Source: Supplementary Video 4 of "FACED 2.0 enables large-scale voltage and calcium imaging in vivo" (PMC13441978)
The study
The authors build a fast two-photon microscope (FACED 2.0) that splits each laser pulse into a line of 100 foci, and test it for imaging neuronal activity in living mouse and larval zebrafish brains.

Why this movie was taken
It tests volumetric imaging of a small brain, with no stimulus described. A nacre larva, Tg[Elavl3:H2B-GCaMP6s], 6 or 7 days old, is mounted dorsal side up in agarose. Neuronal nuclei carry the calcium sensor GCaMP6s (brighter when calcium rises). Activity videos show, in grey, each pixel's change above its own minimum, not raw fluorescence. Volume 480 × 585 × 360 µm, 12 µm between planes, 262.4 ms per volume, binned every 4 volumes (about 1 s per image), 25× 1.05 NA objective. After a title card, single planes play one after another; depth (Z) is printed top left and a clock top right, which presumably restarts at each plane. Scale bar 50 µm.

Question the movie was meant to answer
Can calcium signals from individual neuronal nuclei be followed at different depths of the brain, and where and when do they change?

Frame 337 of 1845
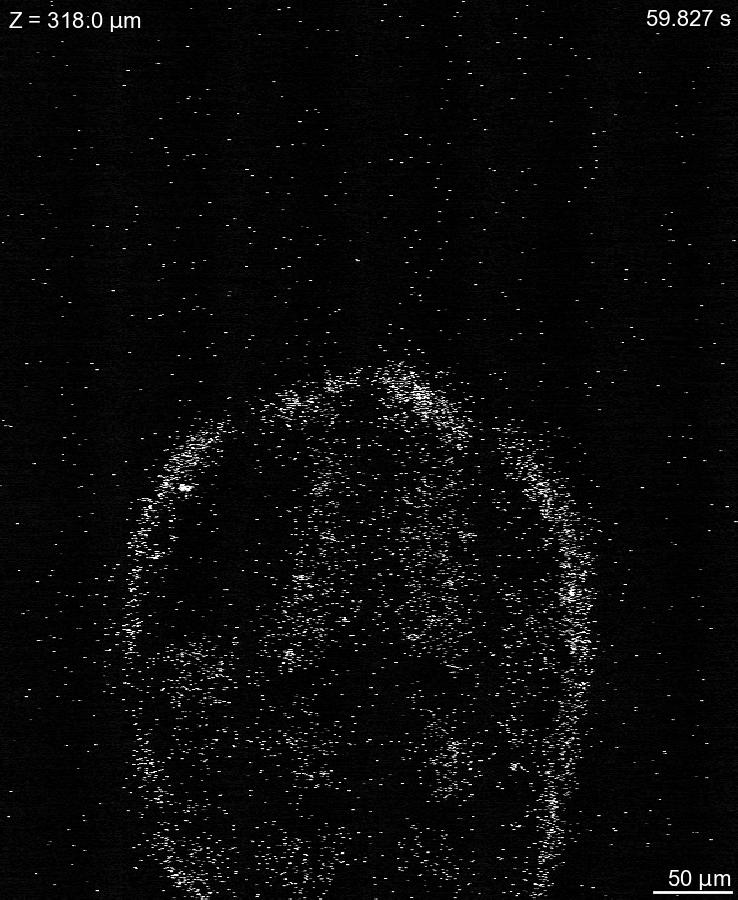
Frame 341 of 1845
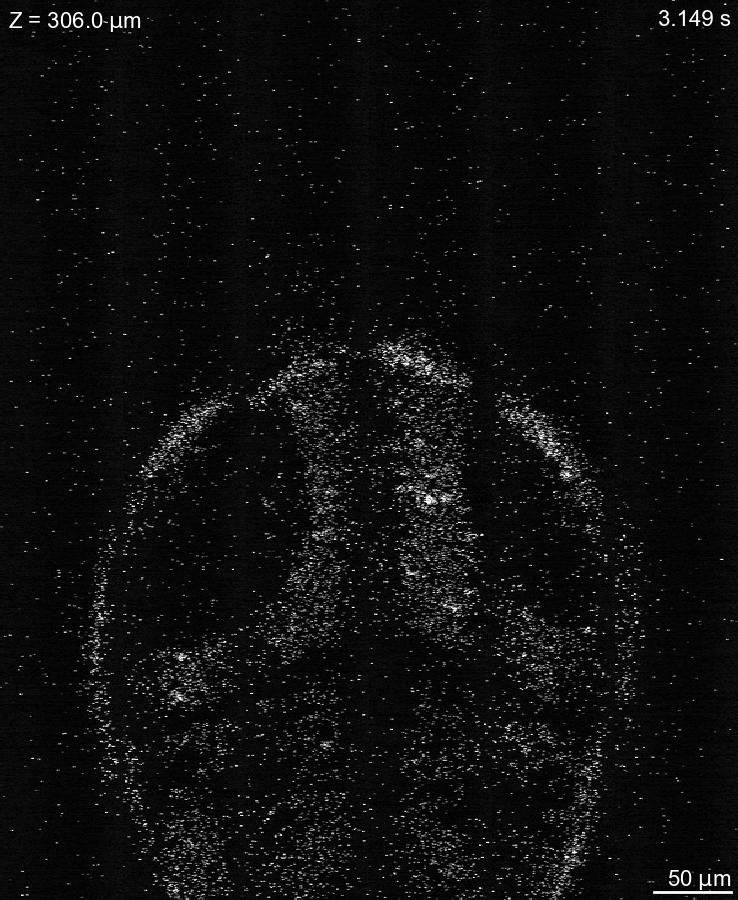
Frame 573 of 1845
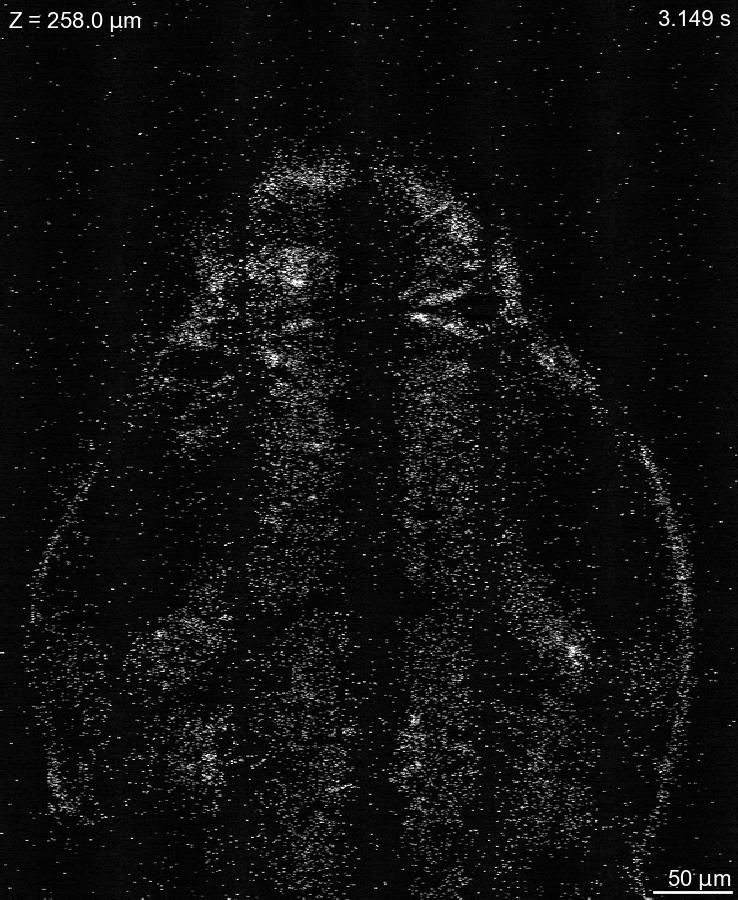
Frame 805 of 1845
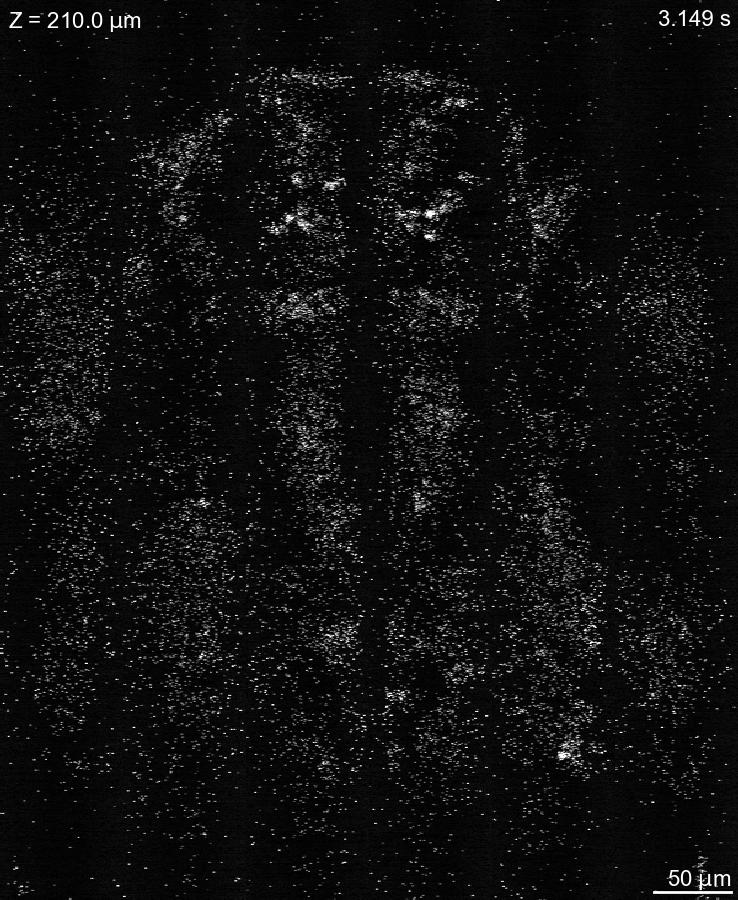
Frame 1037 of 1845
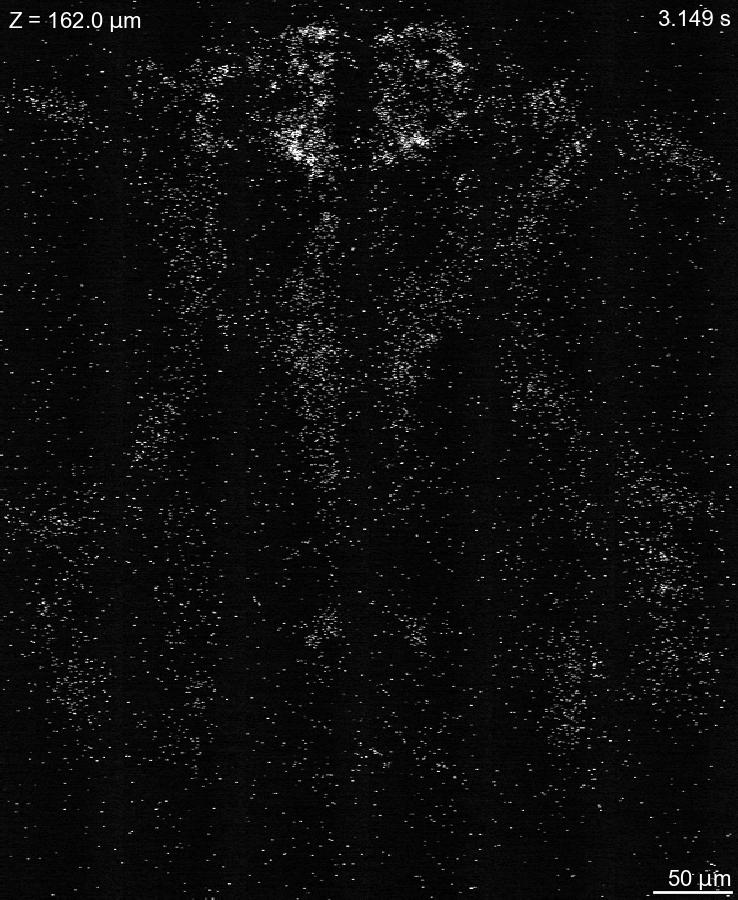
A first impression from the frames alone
A two-sided diencephalic calcium event near 40 s, repeated near 57 s, that spares the telencephalic lobes. Seen: both columns are modest at 3 s at 210 µm and hold filled, bright cell clusters at 41 s. The notes record rises at about 39-47 s and again at 56-58 s in adjacent planes, with hindbrain strips rising too. In the same 210 µm plane the caudal telencephalic clusters are weaker at 41 s than at 3 s, so a global rise in laser power or a field-wide display change is unlikely. Known: if the clocks mark the same volumes, shifted-plane artefacts would rarely give the same sign in four planes. Inference: common input, possibly tied to an attempted movement or a change of state, recruits diencephalon and hindbrain together. Two events in one minute cannot establish the cause.

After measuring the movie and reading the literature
Deep forebrain and hindbrain brighten together twice
In one resting larval zebrafish, cells in two columns of the deep forebrain, mostly on one side of the image, and in the central hindbrain brighten together at about 40 s and again at about 57 s, while the front lobes do not join in.

What cannot be tested comes first. This larva has no tail, eye or stimulus record, so the cause of the activity is open, and 4.2 s sampling of a slow nuclear sensor cannot order the regions in time. The strict nucleus test also went against equal two-sidedness: in the first event only 3 of 54 right-column nuclei passed 2 SD, which is chance.

Within those limits the reader saw something real. Two columns flanking the midline behind the telencephalon brighten between 37 and 43 s and again at 56-58 s, with central hindbrain. In selection-free tiles at 234-198 µm, the image-left column has 68 of 180 active in event 1, 80 in event 2 and 52 in both, against a chance mean of 8.6. The right has 25 of 144, 49 and 14, against 5.7. Left hindbrain has 35 and 53 of 140; right hindbrain is borderline in event 1. The telencephalon has 17 and 16 of 640, below its chance mean of 33. Thirteen of the fourteen left nuclei active in event 1 are active again in event 2.

So the lobes are spared, but their weakening is not established, because the eye box dips too. Lateral midbrain-hindbrain boxes are also somewhat active at event 2, especially on the left. The event is therefore concentrated in these regions, not confined to them.

Artefacts explain it poorly. Residual movement is at most 0.36 µm and agrees across eight planes at the same clock time, which also shows that the clocks are shared. The change does not copy neighbouring-plane differences, and the eye does not rise.

Video 5 is similar: 41 of 167 diencephalic and 29 of 96 hindbrain nuclei rise by more than 30% at 35-41 s, against 0 of 56 telencephalic ones. It is denoised, and it may be the same larva.

The paper never describes the episode, yet Extended Data Fig. 9b plots it as unlabelled bands at about 40 and 57 s in four successive neuron blocks, from motion-registered raw data. Assigning those blocks to 234-198 µm is my inference.

Attempted movement or arousal is the likeliest cause, about 50%. Dunn et al. is the nearest paper opened: spontaneous swims engage hindbrain, tegmentum and, weakly, pretectum and preoptic area. What remains new is small: one recording with a recurring, mostly one-sided diencephalic and hindbrain episode, and a looser match in a second.

Verdict: a real event and an ordinary kind of spontaneous coordinated activity, already visible in the source figure.

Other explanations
1. Laser power or display change, about 2%. For: raised first and dim last images in some planes. Against: telencephalon and eye tiles stay at or below chance in the same images.
2. Axial or lateral movement, about 4%. For: sub-pixel shifts exist, -0.55 px at 55.6 s and +0.45 at 47.2 s; the one-sided strength could suit a tilt, and no axial registration trace is available. Against: same sign in planes 246-198 µm, no match to neighbouring-plane differences, nothing special at 39-43 s.
3. Clocks not shared between planes, about 1%. Against: the same residual shifts at the same clock time in 8 planes.
4. As trigger: sensory event (laser light, objective vibration, uncontrolled light), about 20%. For: moving objective, ambient stimuli not recorded; Video 5's early activity could be a response to scan onset. Against: continuous scanning gives no reason for 40 and 57 s.
5. As trigger: internal network fluctuation without movement, about 20%. For: spontaneous assemblies spanning regions and sides are known. Not separable here.
The remaining 10% of trigger probability is unassigned.

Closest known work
NEAREST OPENED: PMC4841782 (passages; Dunn et al. 2016). Same: spontaneous activity, strong hindbrain and tegmentum, weaker preoptic and pretectal signals. Differs: behaviour recorded and averaged over fish. Left as new: only this two-event, mostly one-sided diencephalic plus hindbrain episode with no telencephalic share, in one recording with a looser match in a second.
PMC9940913 (passages; van der Plas et al. 2023): spontaneous assemblies from about 40,000 neurons, some bilateral, with a diencephalic cluster. Differs: long recordings, model-based.
PMC3620503 (passages; Panier et al. 2013): bilateral distant clusters correlated with presumed fictive swimming. Differs: spinal cord and hindbrain, single plane.
PMC12393609 (passages; preprint): tail-tracked imaging with motor-associated groups in hindbrain, midbrain and forebrain. Differs: compares dopamine-deficient fish.
PMC5529444 (passages): untreated larvae are active mainly in hindbrain, tegmentum and caudal hypothalamus; thalamus and pretectum trend up with strychnine. Differs: drug study, time averages.
PMC6783268 (not opened; abstract): pretectal population active at hunting initiation.

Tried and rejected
Withdrawn: columns reaching 270-138 µm in both events, and equal strength on both sides. Telencephalic suppression: rejected; at 210 µm and 58 s it is -16% and the eye box -17%, although telencephalic tiles below -2 SD (20 and 37 of 640) slightly outnumber those of the eye in proportion (4 and 13 of 364), so a small real fall is not excluded. Correlation between events as proof of re-recruitment: with separate baseline halves it is 0.72-0.84 (left) and 0.38-0.78 (right) at 234-198 µm, but the non-joining telencephalon also reaches 0.81 at 210 µm, so the overlap counts are used instead. Comparing only 3 s with 41 s: rejected, early images differ in background. Lags: not claimed. Boxes were drawn after seeing the difference map, so they favour the effect; tiles remove nucleus selection but not box selection. Video 5 PCA was a guide only. Nine literature searches found no described match, which is weak evidence of absence.

